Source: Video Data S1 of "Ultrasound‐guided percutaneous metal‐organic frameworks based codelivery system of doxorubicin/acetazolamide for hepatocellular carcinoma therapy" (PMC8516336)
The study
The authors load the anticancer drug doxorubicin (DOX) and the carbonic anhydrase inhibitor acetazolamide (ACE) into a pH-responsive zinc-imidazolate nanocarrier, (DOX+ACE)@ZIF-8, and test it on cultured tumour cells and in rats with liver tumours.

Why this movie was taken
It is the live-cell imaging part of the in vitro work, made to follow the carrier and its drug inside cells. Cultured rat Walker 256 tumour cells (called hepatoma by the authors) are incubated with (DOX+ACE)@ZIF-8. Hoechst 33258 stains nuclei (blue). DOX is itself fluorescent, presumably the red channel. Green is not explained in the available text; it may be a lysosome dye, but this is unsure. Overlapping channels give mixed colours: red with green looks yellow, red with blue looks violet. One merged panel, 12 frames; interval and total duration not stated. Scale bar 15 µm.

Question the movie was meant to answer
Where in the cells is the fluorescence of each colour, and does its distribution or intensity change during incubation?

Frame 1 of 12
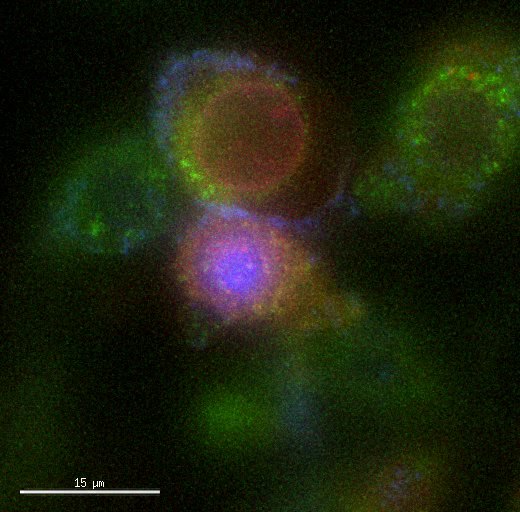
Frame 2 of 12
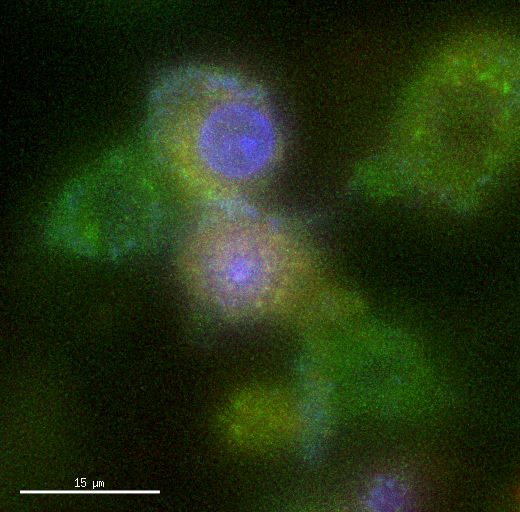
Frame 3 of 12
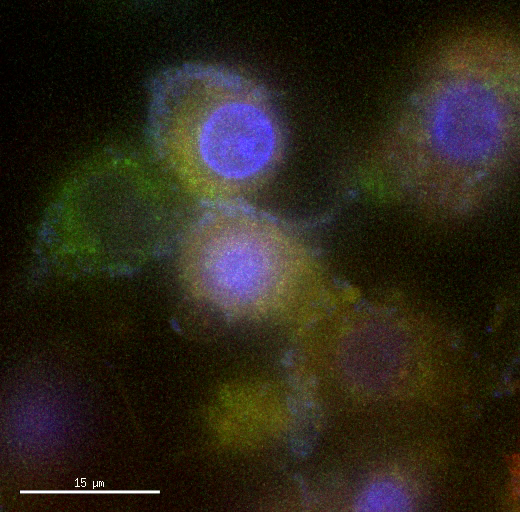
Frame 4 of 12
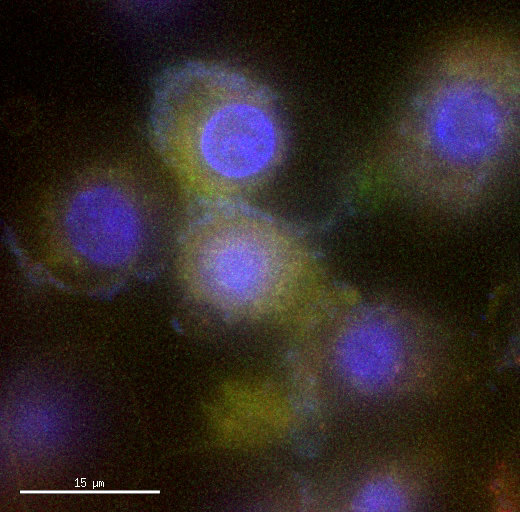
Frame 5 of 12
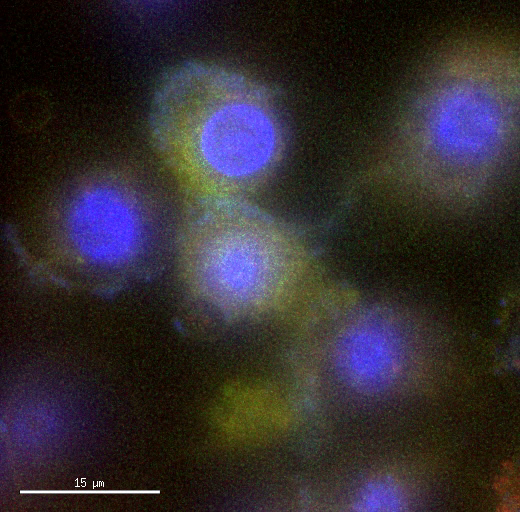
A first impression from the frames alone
Granule loss is timed to each cell's own Hoechst entry. Seen: each cell loses its discrete granules of unidentified dye at about the frame when its nucleus takes up Hoechst: upper cell at frame 2, right-hand cell at frame 3, left cell at frame 4. The left cell still shows granules in frame 3, when the right-hand cell has largely lost its own. The lower-right cell fades at frame 3 as its nucleus first appears. Earlier notes mostly treated the fading as shared and possibly optical, but different onset frames argue against a global exposure or bleaching cause. Known: lysosomal dyes leave vesicles when acidity or membrane integrity is lost, and lysosomal rupture can precede or accompany plasma membrane failure. Inference: vesicle failure and a permeability switch may be one event, possibly driven by acid dissolution of the carrier and a zinc load. The dye's identity is unknown, and the upper cell keeps a diffuse perinuclear pool.

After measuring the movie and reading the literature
Lysosome spots fade, but not timed to Hoechst
Nuclei in four drug-treated tumour cells light up with DNA dye at different frames and green lysosome spots fade over the same few frames, but in the three cells that can be scored the fading is not reliably tied to each cell's own nuclear staining.

The claim needs each cell's granule loss to follow its own Hoechst onset. Only three cells have granules to score, and the test came out against it. Shuffling onsets among them put the claimed order 2nd of 6 at first, and mostly 3rd or 4th across 60 analysis variants. The right cell does lose contrast before the left in 60 of 60 variants, but when the left nucleus stains, between frames 3 and 4, the left loses more contrast than the right in only 15%. The controls that would identify a cause (death dye, zinc probe, empty carrier, light only) do not exist, and the paper's other movie is ultrasound.

What is seen is simpler. Four of four newly staining nuclei turn Hoechst-positive at staggered frames: upper 2, right 3, left 4, lower-right faintly 3 and strongly 4. Green spots decline in three of three granular cells. Whole-cell red rises near onset in three of four cells, but not in the upper (79 to 82), and the red alignment is lost if lower-right onset is set at 4.

Other results also go against the claim. Contrast falls at frame 2 in all five cells, including the central one, which was Hoechst-bright already (.26 to .17); the left cell then recovers. The right cell fades gradually, the left keeps a granule after onset, and the lower-right gains weak spots at frame 3.

The green dye is LysoTracker Green, loaded before Hoechst and before the carrier. Staggered Hoechst entry, with red rising in three of four and one nucleus measuring 11.1 µm before (red rim) and 8.7 µm after (Hoechst), suggests cells becoming leaky one after another. That is inference. In the upper cell, blue puncta persist while green ones go, so defocus alone is not enough there. Elsewhere bleaching, dye escape and the frame-2 change remain open. Staggered timing does not exclude light as a cause, since cells may die at different times from the same exposure.

The general sequence is known. In pyroptotic macrophages LysoTracker declines 6-9 minutes before Sytox entry (PMC6294780), and photosensitised rat cells lose LysoTracker and admit propidium iodide within minutes (PMC2939899). Only the setting would be new.

The paper reports weakening yellow and growing violet, read as delivery to nuclei. Main Figures 1-4 do not show this experiment; Figure S4 does, but its image could not be opened. The modest caution worth keeping is that violet nuclei here may mark leaky cells.

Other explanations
Initiator of any cell death (all untested here):
1. Phototoxicity, about 40%. For: DOX, Hoechst and LysoTracker imaged together; a photosensitiser plus light gives LysoTracker decline then PI entry in minutes (PMC2939899); PMC11468280 describes Hoechst/UV phototoxicity as a longstanding concern. Against: that paper found none at its own low-dose settings; no light dose or unexposed field here.
2. Carrier or zinc-driven lysosome failure, about 10%. For: zinc permeabilises lysosomes in neurons; the carrier is acid-labile (Figure 2I). Against: no zinc probe or empty-carrier control; granule timing test failed.

Cause of the granule loss:
3. LysoTracker bleaching or dye loss unrelated to Hoechst, about 35%. For: LysoTracker Green fell to 18% in 80 s of strong laser, and fades in alkalinised or permeabilised lysosomes; fading is not aligned to onset. Against: the left cell is back at .36 in frame 3 when the other two have faded.
4. Frame-2 image quality, focus or shape change, about 20% as main cause. For: contrast falls in 5 of 5 cells at frame 2 and recovers only in left and lower-right. Against: blue puncta persist in the upper cell.
5. Slow live staining by Hoechst, about 10%, for the nuclear signal. For: 33258 is a poorer live stain than 33342. Against: abrupt staggered onset, with red rise in 3 of 4.

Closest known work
Nearest: PMC6294780 (opened). LysoTracker declines 6-9 min before each pyroptotic macrophage becomes Sytox-positive. Same: lysosome dye loss aligned to membrane permeability per cell. Differs: macrophages, inflammasome trigger, impermeant dye, 3-min sampling. What is left as new here is only the setting (DOX/ZIF-8, Walker 256), and the alignment itself is not established.
PMC2939899 (opened): rat C6 cells, photosensitiser plus light; gradual LysoTracker decline (not shown) and PI entry by 3 min.
PMC7150486 (opened): carbon black lowers LysoTracker and causes necrosis in macrophages; population data.
PMC11560978 (opened): zinc causes lysosomal permeabilisation and neuron death.
PMC10745904 (opened): DOX-loaded ZIF-8 in HepG2 with LysoTracker Green at 1 and 4 h, read as lysosomal escape; no permeability timing.
PMC7254985 (opened): LysoTracker Green bleaches and escapes permeabilised lysosomes.
PMC11468280 (opened): limits of Hoechst live imaging.

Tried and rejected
Granule-onset alignment: 2nd of 6 in the first analysis, mostly 3rd or 4th across 60 variants; rejected as established. Frame-2 timing: untrustworthy, contrast falls in 5 of 5 cells. Lower-right cell as a supporting case: rejected, no spots to lose. Stage drift: rejected. Pure defocus: rejected for the upper cell only; untestable in right and left, where nuclear blue glare spoils normalised blue contrast. Blue and green puncta as the same organelles (Hoechst released from lysosomes): weak correlation .22-.33, not supported. Not runnable: known death dye, zinc probe, empty-carrier, free-DOX and light-only controls, z-stack, finer time steps, replication, Fig S4 image.

